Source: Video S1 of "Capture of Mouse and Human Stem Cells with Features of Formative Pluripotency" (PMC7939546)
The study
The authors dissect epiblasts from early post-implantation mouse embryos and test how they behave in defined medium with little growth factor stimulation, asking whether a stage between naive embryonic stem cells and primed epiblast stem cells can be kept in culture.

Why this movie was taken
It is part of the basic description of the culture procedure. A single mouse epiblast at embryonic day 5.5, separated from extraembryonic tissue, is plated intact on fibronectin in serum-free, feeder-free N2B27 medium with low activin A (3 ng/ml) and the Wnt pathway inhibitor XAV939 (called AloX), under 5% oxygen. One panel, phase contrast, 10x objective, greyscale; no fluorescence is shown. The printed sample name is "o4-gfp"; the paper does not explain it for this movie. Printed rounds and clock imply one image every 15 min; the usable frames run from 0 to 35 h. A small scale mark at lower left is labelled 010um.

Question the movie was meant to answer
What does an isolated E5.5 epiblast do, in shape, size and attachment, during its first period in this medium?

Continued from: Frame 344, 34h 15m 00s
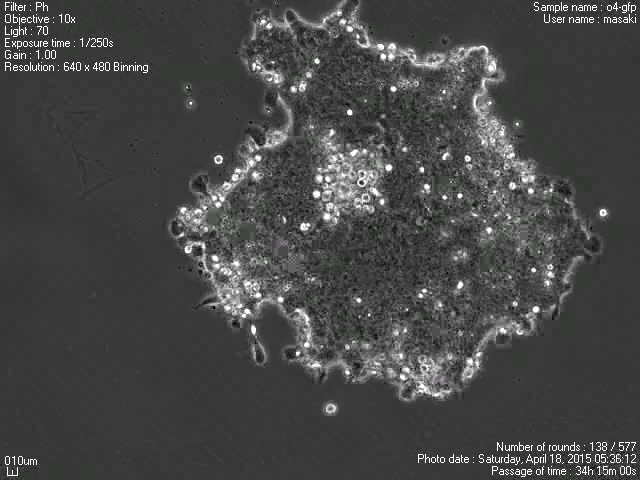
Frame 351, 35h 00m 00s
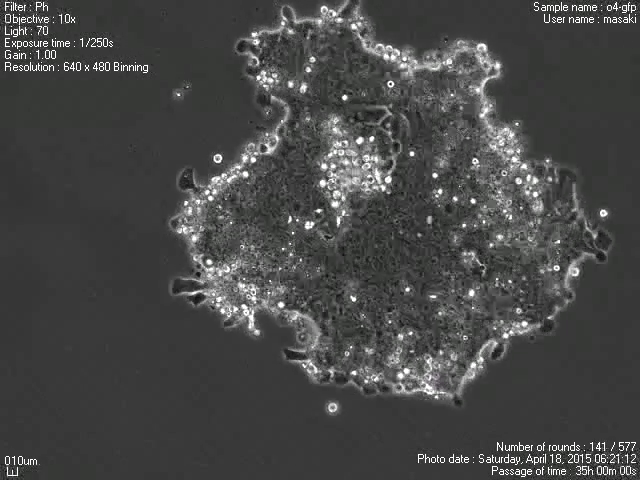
The epiblast sheet picks up some speed again as it renews its anchors, its footprint growing by about 5% in 45 min after nearly two slow hours. On the left flank, dark edge cells lengthen outward, one becoming a stout process about 30 µm long, mostly from 34h45, and the rightmost corner and flank above it also push out. They probably gain integrin contacts there. The lower lobe meanwhile loses its blunt front to a straighter, taut edge ending in one pointed corner, as junction-coupled actomyosin tension could do.

The nearly free cell I described at 34h15 shortens back to a small stub at the margin, so its connection held.

Beside the mound, the dark outlines become a chain of phase-dark, polygonal shapes with bright borders, clearest at 35h. These could be flattening cells at the mound's edge, a fold, or gaps in the sheet; they hint at, but do not prove, cells leaving the mound.

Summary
The isolated epiblast acts as a cohesive epithelium that grips its substrate late and then flattens. Cadherin junctions, integrin adhesion and actomyosin tension probably govern this, though phase contrast shows none of them directly. From 0 to about 9 h the two lobes round up and coalesce. The tissue turns as one body at 10–12.5 h, so it is still weakly anchored. A first flattened cell appears outside it at 12h45, and others leave from about 16 h. The tissue itself begins to flatten gradually at 15–16 h and accelerates from about 18 h. Its mean outward advance is about 1 µm/h over the first 13 h, 4 µm/h at 18–20 h, and 7–9 µm/h from 20 h to nearly 32 h. It then falls to 2–3 µm/h for two hours and partly recovers in the last hour. The footprint reaches about three times the original at 20 h, nine times at 27 h, fifteen at 31h45 and seventeen at 35 h. Throughout, edge cells extend, release and replace anchors while taut, concave edges span between them. One escaped cell divides at 22h30–23h30. A central mound persists and loosens into round bodies, some probably dying cells.

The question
The movie answers clearly for shape and attachment, and partly for size. The epiblast changes from a compact, two-lobed explant of about 80–90 µm (0 h) to a broad, irregular sheet roughly 400 µm across (35 h), with the tip of one lobe just outside the field in the last 90 min. Attachment is delayed: the margin is still haloed and unspread at 13h15, spreading is evident at 20 h, and multiple anchors surround the sheet at 27 and 31h45. Footprint growth is unmistakable, but flattening dominates the early rise and thickness is unknown, so growth in cell number is unresolved beyond one clear division of an escaped cell. Pluripotency, lineage and long-term maintenance are not tested, and there is no comparison medium.

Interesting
First, spreading starts only after about 15 h and builds up over several hours. The cells may need time to repack, remodel basement membrane or switch integrins. I am confident of the delay, but not of its cause. Comparing fibronectin with laminin, blocking integrins, and staining paxillin and laminin at 6, 12 and 18 h would test this, using several explants.

Second, cells leave the sheet, and one divides. One daughter touches the sheet again, while its sister stays apart, rounds up by 28 h and is still undivided at 32h30, carried against the sheet's corner. This could reflect reversible, partial loss of epithelial character or contaminating visceral endoderm, with poor survival away from the sheet. The division is clear; identity and rejoining are uncertain. Lineage reporters, with OCT4, GATA6 and E-cadherin staining, would separate these.

Third, the mound resolves into ring-like bodies, with polygonal outlines beside it by 35 h. It could be a site of cell extrusion, a remnant of a lumen, or a reserve feeding the sheet. My confidence in each is low. Confocal imaging with nuclear and membrane reporters, cleaved caspase-3 and podocalyxin would show which, and whether cells enter the sheet.

